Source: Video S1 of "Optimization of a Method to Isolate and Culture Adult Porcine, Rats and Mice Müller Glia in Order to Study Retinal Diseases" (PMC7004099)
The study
The authors compare digestion enzymes, coatings and media for isolating and growing primary Müller cells (retinal glia) from adult pig, rat and mouse retinas, and characterise the cultures by immunostaining, flow cytometry and time-lapse imaging.

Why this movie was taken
It is the sample movie for the time-lapse analysis of proliferation kinetics. It shows one field of a primary culture from 12-month-old pig retina, with no drug treatment mentioned. Culture conditions are not stated for this movie; probably papain digestion, poly-L-lysine plus laminin coating and DMEM with 10% FBS. Single greyscale transmitted-light panel, phase contrast by appearance; no fluorescent marker is mentioned. 20X objective, 37°C, 5% CO2. One frame every 10 min, 144 frames, printed clock 0 h to 23 h 50 min. The paper describes imaging from day 3 to day 6 in culture; which part this movie covers is not stated. Printed scale bar 10 µm.

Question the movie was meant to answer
How do adult pig Müller cells behave in culture over about a day, and do they divide; if so, how often and how long does a division take?

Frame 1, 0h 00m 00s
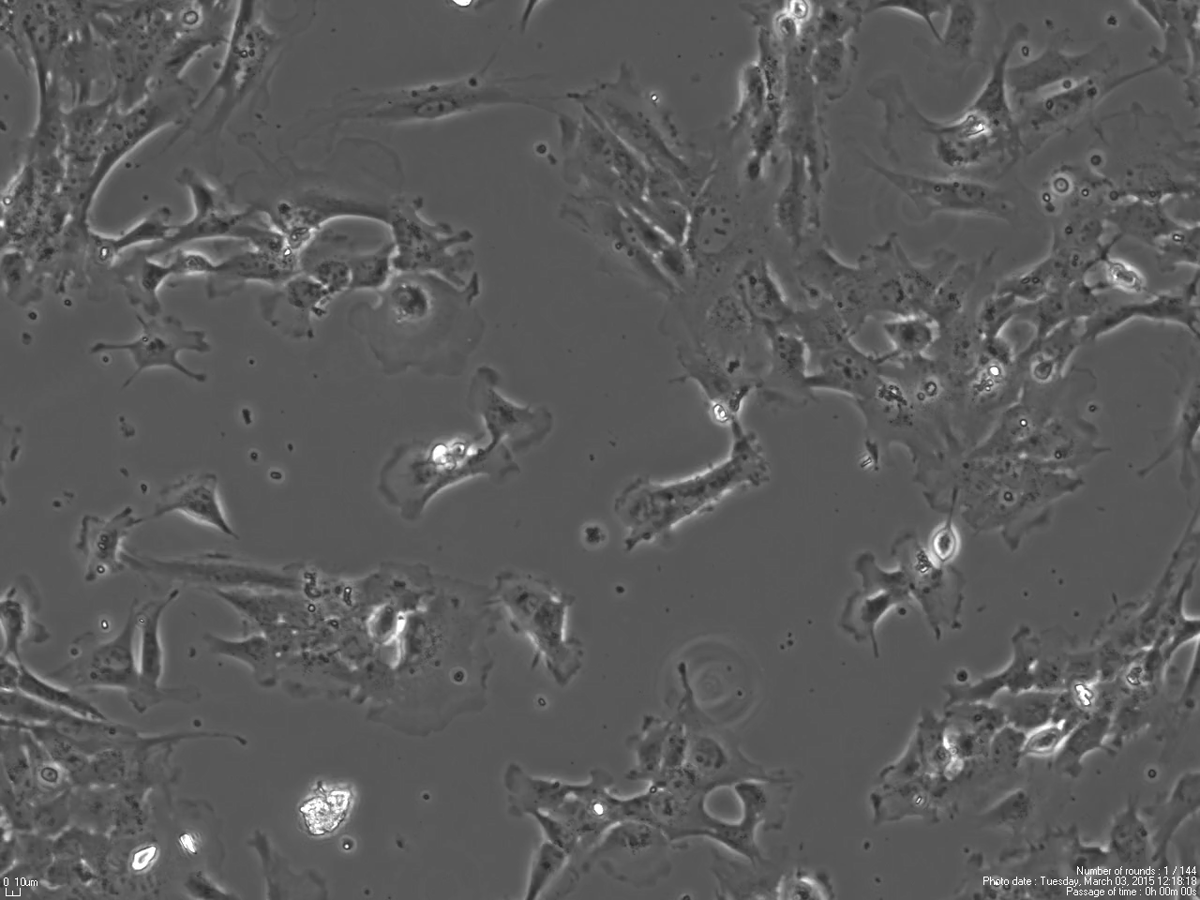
These cells are probably mostly Müller glia, the radial glia that span the retina and support its neurons by clearing glutamate, buffering potassium and supplying metabolites. In the intact adult mammalian retina they rarely divide. Dissociation removes their neuronal partners and layered architecture, and in other Müller cultures, adhesion to a coated surface in serum pushes them toward a flatter, migratory, proliferative state that resembles reactive gliosis. The movie asks whether cells from a 12-month-old pig re-enter the cycle, how often, and how long a division takes. An adherent cell normally rounds up for mitosis, splits and respreads, so phase contrast can time it without a label.

At the start, the culture is established but subconfluent. Cells sit in patches joined by close contacts, with open substrate between them, so many still have a free edge to move into. Some have spread into thin, broad lamellae, as at the margin of the lower-left cluster; others are elongated or extend several processes, a mix consistent with cells at different stages of spreading and polarisation, though contaminating cell types cannot be excluded without markers. A few compact, bright bodies could be mitotic, weakly attached or dying cells; only their subsequent behaviour can separate these. No division can be scored yet.

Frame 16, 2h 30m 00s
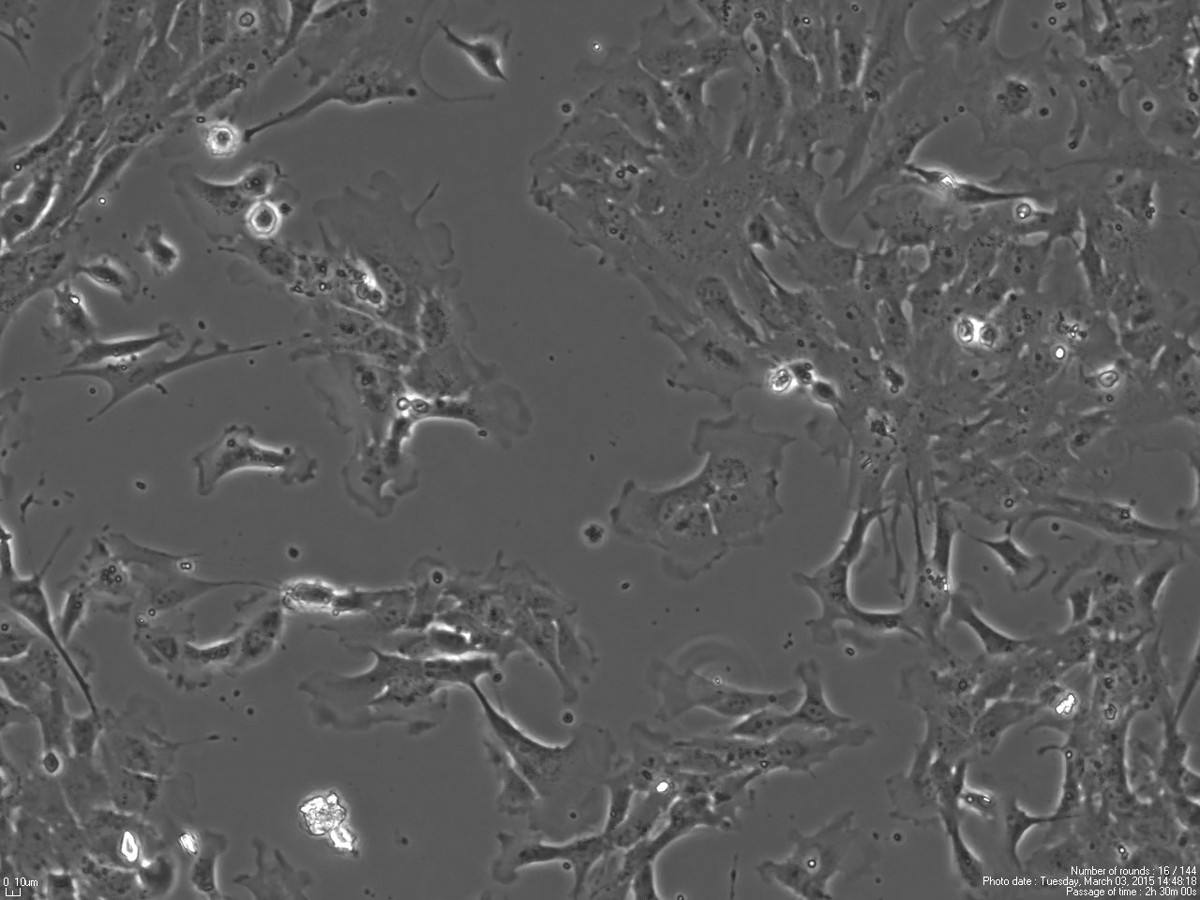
Cells are already dividing while their neighbours crawl and reshape. In the right-hand sheet, one cell was round at 10 min, two-lobed at 20 min and flat by 30 min; another was a doublet at 2 h 10 min. At the lower right, a sphere present at 30 and 40 min had become a doublet by 50 min. Beside the lower-left cluster, a spread cell drew in its edges, was two-lobed by 50 min and lay as a flattened pair by 1 h 20 min. These sequences fit mitosis and cytokinesis. Others are less clear: at the cluster's margin, a bright sphere with a dark central bar, perhaps a metaphase plate, stayed round for about 40 min before that area flattened, and an isolated cell rounded and respread without obvious daughters. Cells in other systems dismantle focal adhesions on entering mitosis (PMC9106588), but interphase cells that lose adhesion can round in a similar way (PMC10165398), so the two-lobed stage is the better evidence.

Elsewhere, lamellae probably driven by actin polymerisation have filled much of the upper-right gap, and two central-left groups have joined. Contacts also break: the central group lost its thin tether to the sheet by 30 min and then spread. Rounded cells and a bright doublet are present now, their fates still open.

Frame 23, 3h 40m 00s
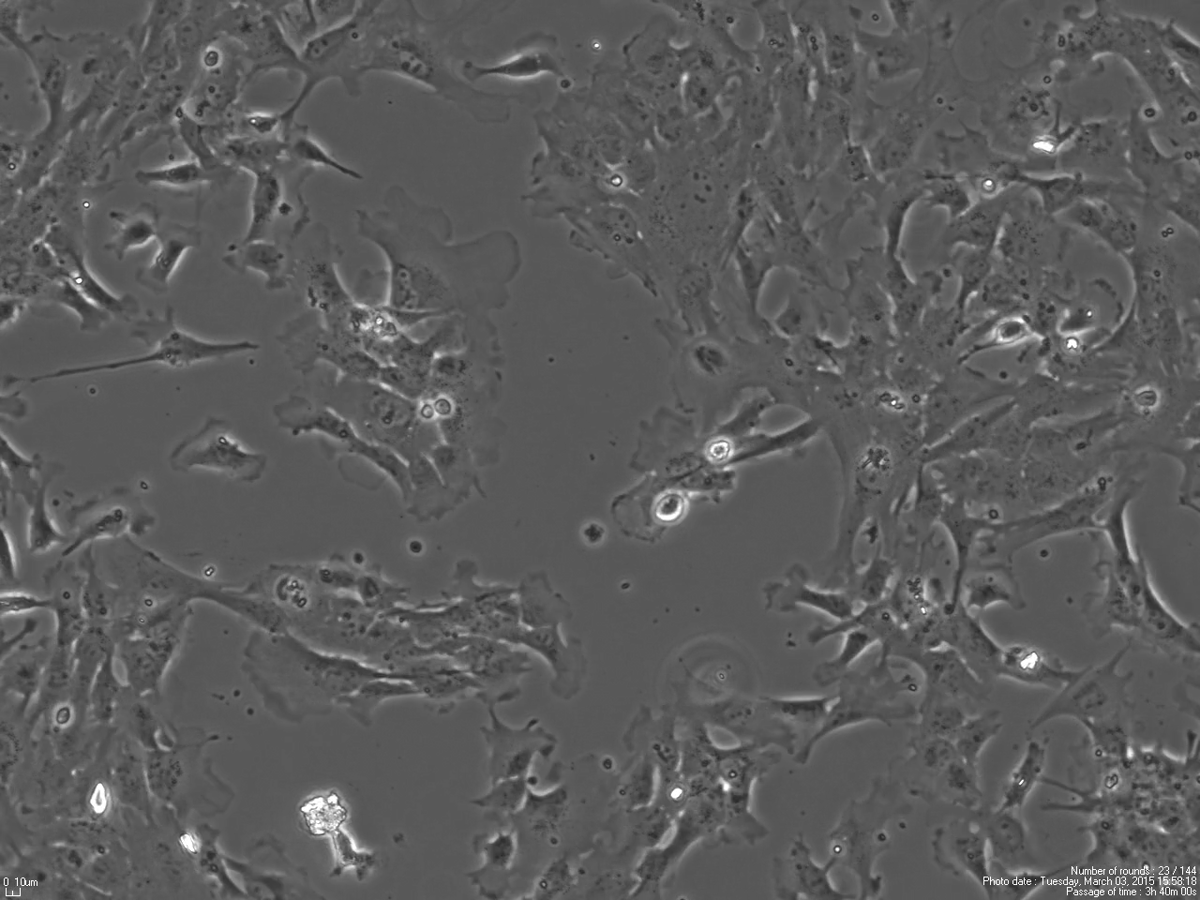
Several cells now divide almost together, so these adult cells are clearly cycling. The bright doublet in the right-hand sheet flattened into a pair by 2 h 40 min. Just above it, a neighbour rounded by 2 h 50 min, was two-lobed at 3 h and flat by 3 h 20 min. A third nearby and one at the left sheet's margin followed similar courses. Rounding and splitting thus take tens of minutes, with respreading starting almost at once, probably as integrin adhesions re-form. A cell in the central group has just rounded within its residual footprint, a likely next mitosis.

The earlier isolated cell probably did divide: it stretched into a dumbbell, then one end joined the left central cluster while the other remained behind. Sheet cells have also bridged to the central group, while the lower clusters lost their tether, so contacts stay labile. The small bright body among the bridging cells persists without splitting, suggesting a dying cell or debris.

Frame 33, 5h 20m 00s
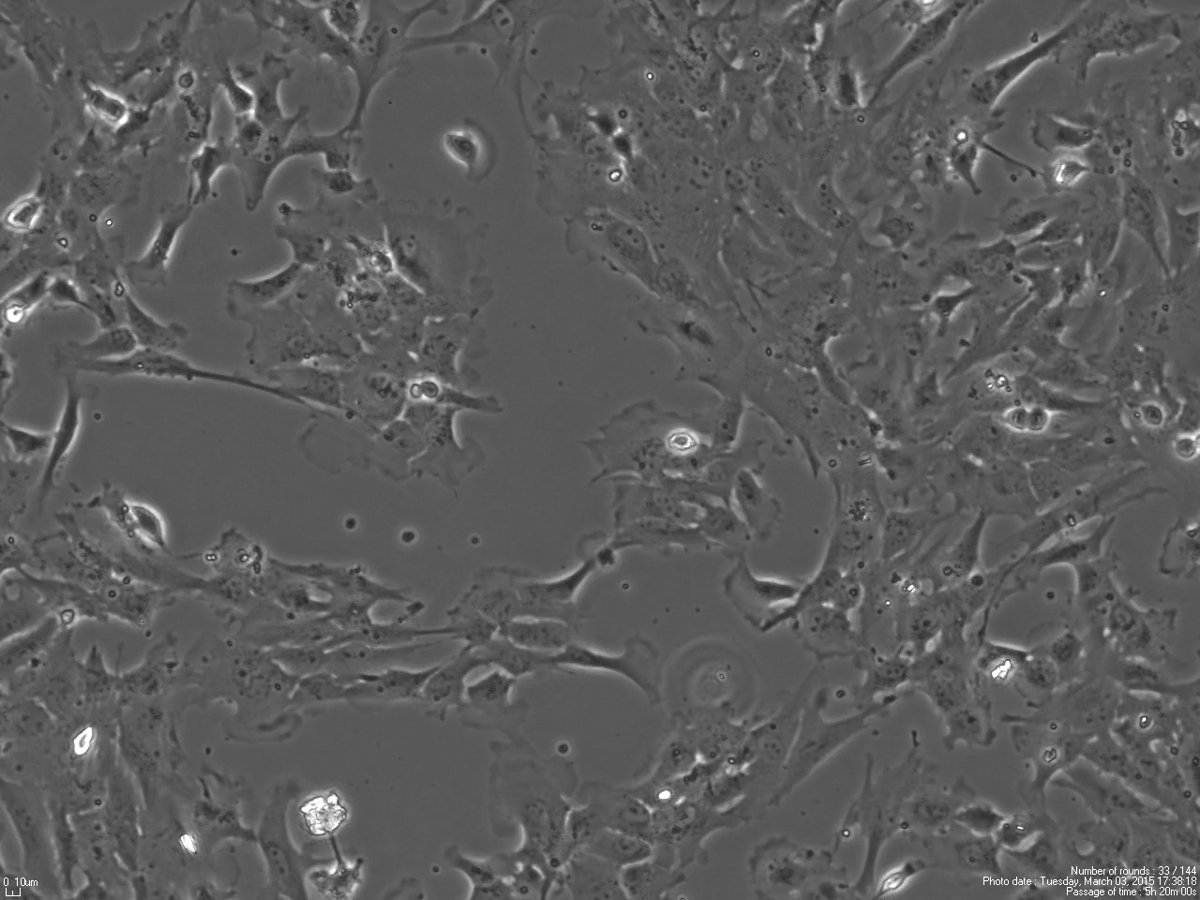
Division continues alongside rapid cycles of contraction and respreading, so rounding alone overcounts mitoses. In the central group two cells divided in succession. The one already round was a doublet by 3 h 50 min and its daughters were flattening from 4 h; the cell beside it then rounded at 4 h, was a doublet at 4 h 10 min and was flattening by 4 h 20 min. Right-hand sheet cells also split between about 4 h and 5 h, and a fresh bright doublet there is probably in late cytokinesis. By contrast, the broad cell atop the left central cluster pulled in its lamella, became a narrow bright spindle by 4 h 10 min, then spread again without a clear daughter pair. Actomyosin contraction and adhesion turnover probably explain that better than mitosis. Another cell beside the central group rounded only briefly, around 4 h 50 min; its outcome is unclear.

Patches are linking up. The lower cluster sent out a process that now meets the central group, while a long bipolar cell spans from the left sheet to the left central cluster. Retraction opened a gap in the right-hand sheet at 4 h 10 min, and neighbours have since closed it.

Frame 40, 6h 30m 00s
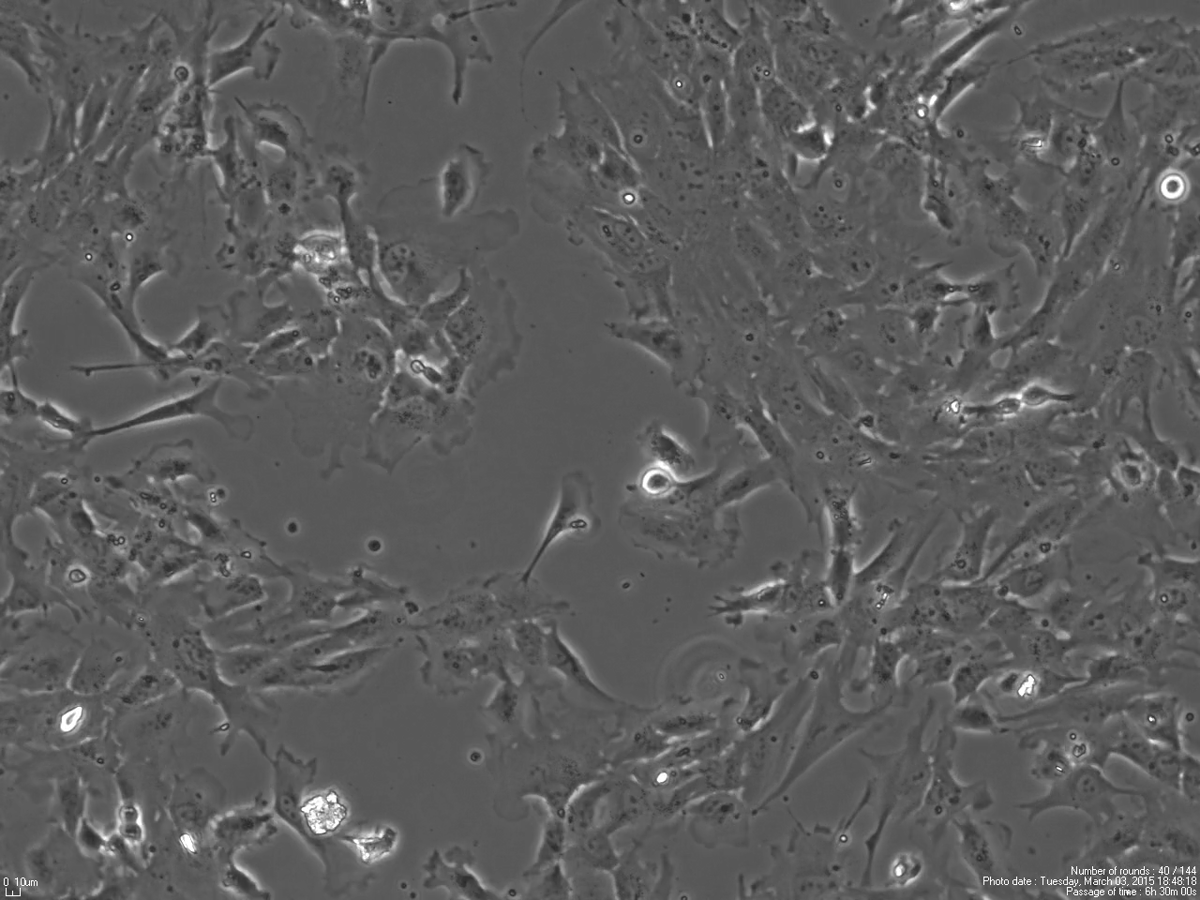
The culture keeps dividing while its patches re-link, and two divisions on the left can be timed. At the margin of the lower-left cluster, a partly contracted cell became compact by 5 h 30 min, two-lobed by 5 h 40 min and flat by 6 h. In the left central cluster, a cell drew in at about 5 h 40 min, was a bright doublet at 6 h and had flattened by 6 h 10 min, so daughters regain adhesion within minutes. The right-hand sheet's doublet also flattened, supporting late cytokinesis.

The isolated cell in the gap only changed shape and respread toward the left central cluster, probably through actomyosin and adhesion turnover. The upper-left sheet now bridges to that cluster, whereas the long bipolar cell's rear process came free of the left sheet by 6 h 20 min. The lower cluster's process was a transient contact: its cell left the central group and trails a tail.

Newly rounded cells in the central group and right-hand sheet, and a lower-left doublet, remain unscored.

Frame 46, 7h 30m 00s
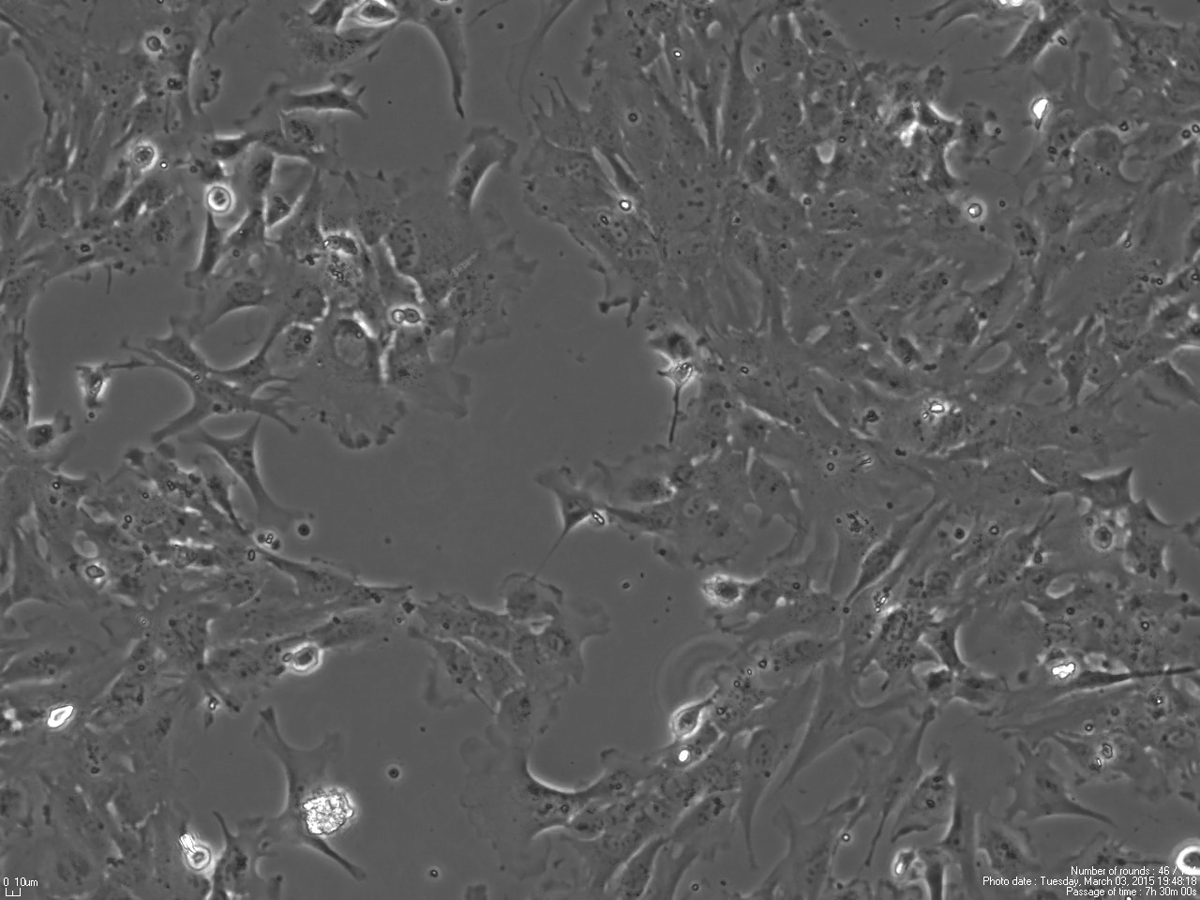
Division continues at a fast tempo. The rounded cell in the central group stayed spherical until 6 h 40 min, split into a doublet by 6 h 50 min and was flattening as a pair by 7 h. The far-right sheet's rounded cell was two-lobed at 6 h 40 min and flat by 6 h 50 min; another in the left sheet rounded at 6 h 50 min, split by 7 h and respread by 7 h 10 min. Rounding to respreading can thus fit within about 20–30 min at this sampling; DNA replication beforehand is invisible here. The lower-left doublet remains ambiguous.

Migration is also remaking contacts: the tailed cell rejoined the central group while its thin tail still reaches toward the lower cluster, and that group is now broadly continuous with the right-hand sheet. A contracted cell it shed crawled up to the sheet margin, trailing a thin process, probably through adhesion turnover and rear retraction. On the left, the bipolar cell lost its sheet contact and spread onto the lower-left cluster.

Newly rounded cells on both sides await scoring.

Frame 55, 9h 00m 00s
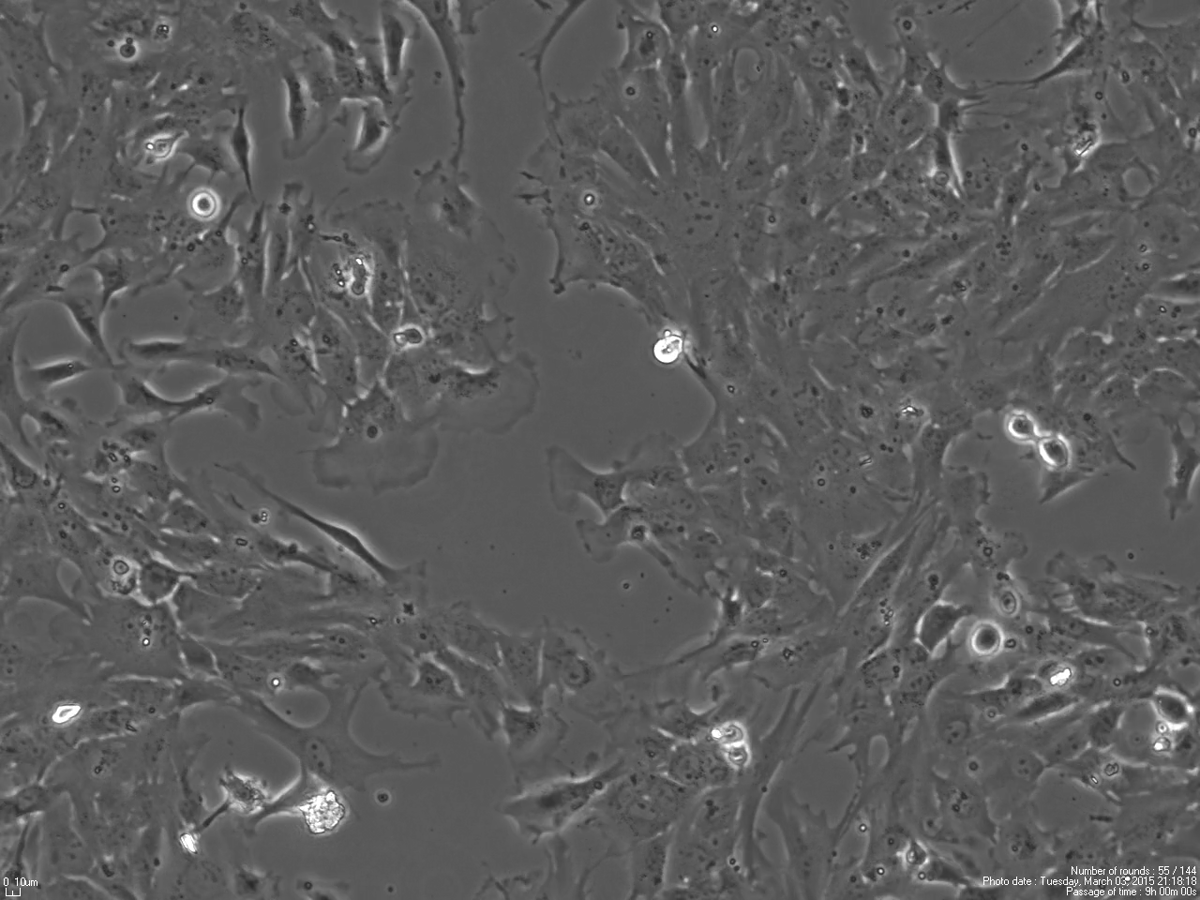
The cells keep dividing while their neighbours close some gaps and reopen others. The contracted cell at the lower edge of the central group rounded by 7 h 40 min, was a doublet at 8 h and a flattening pair by 8 h 20 min. Beside the left sheet, a sphere at 8 h split by 8 h 20 min and left two elongated cells by 8 h 30 min. At the edge of a widened gap in the right-hand sheet, a cell is now a connected dumbbell, probably finishing cytokinesis. Fresh spheres nearby and in the left sheet are likely entering mitosis.

The cell shed earlier to the right-hand sheet's margin differs: it has stayed bright and irregularly lobed since 8 h without respreading. That suggests blebbing and perhaps death, although a stalled mitosis remains possible.

The left central cluster pushes broad lamellae into open substrate, probably by Arp2/3-driven actin assembly. The tailed cell's tether to the lower cluster is gone, but a new thin process now approaches that cluster from the central group.

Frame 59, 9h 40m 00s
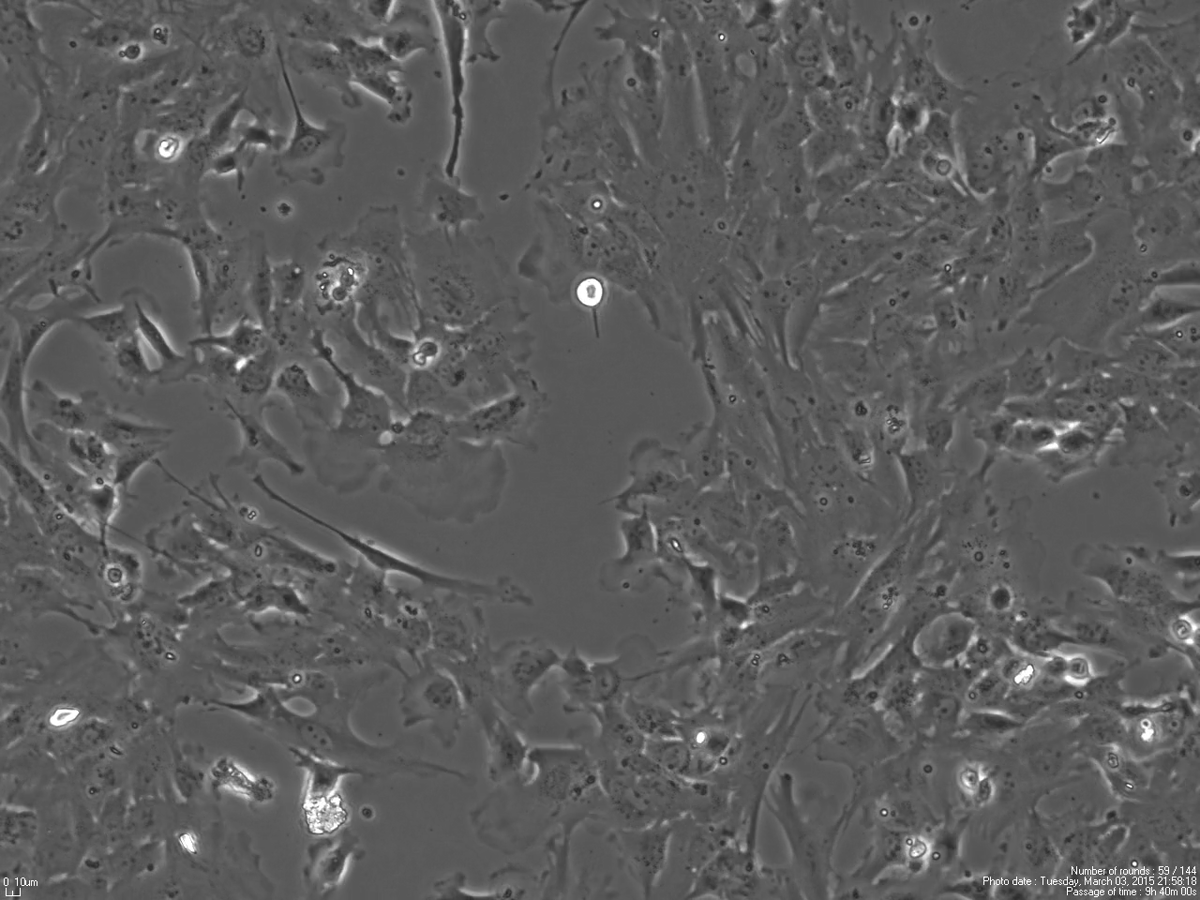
The cells complete most of the divisions that were pending, and their daughters re-attach quickly. In the right-hand sheet, the dumbbell shortened into a doublet by 9 h 10 min and was flattening by 9 h 20 min, confirming cytokinesis. The sphere below it split by 9 h 20 min and left spread cells by 9 h 30 min. The left-sheet sphere had divided by 9 h 10 min. Lower in the right-hand sheet, a cell rounded by 9 h 30 min and is already two-lobed, so division stays within tens of minutes.

The shed cell contrasts: bright for about 100 min with no daughters, it has lost its lobes, moved along the sheet margin and is now a smooth sphere trailing a thin fibre. It is barely anchored, so dying or arrested in mitosis both remain possible.

The left central cluster keeps advancing its lamella and the bipolar cell lengthens into the gap, while the central group pulls its front back. A space is widening beside the left sheet, probably as contracting cells outpull weak junctions.

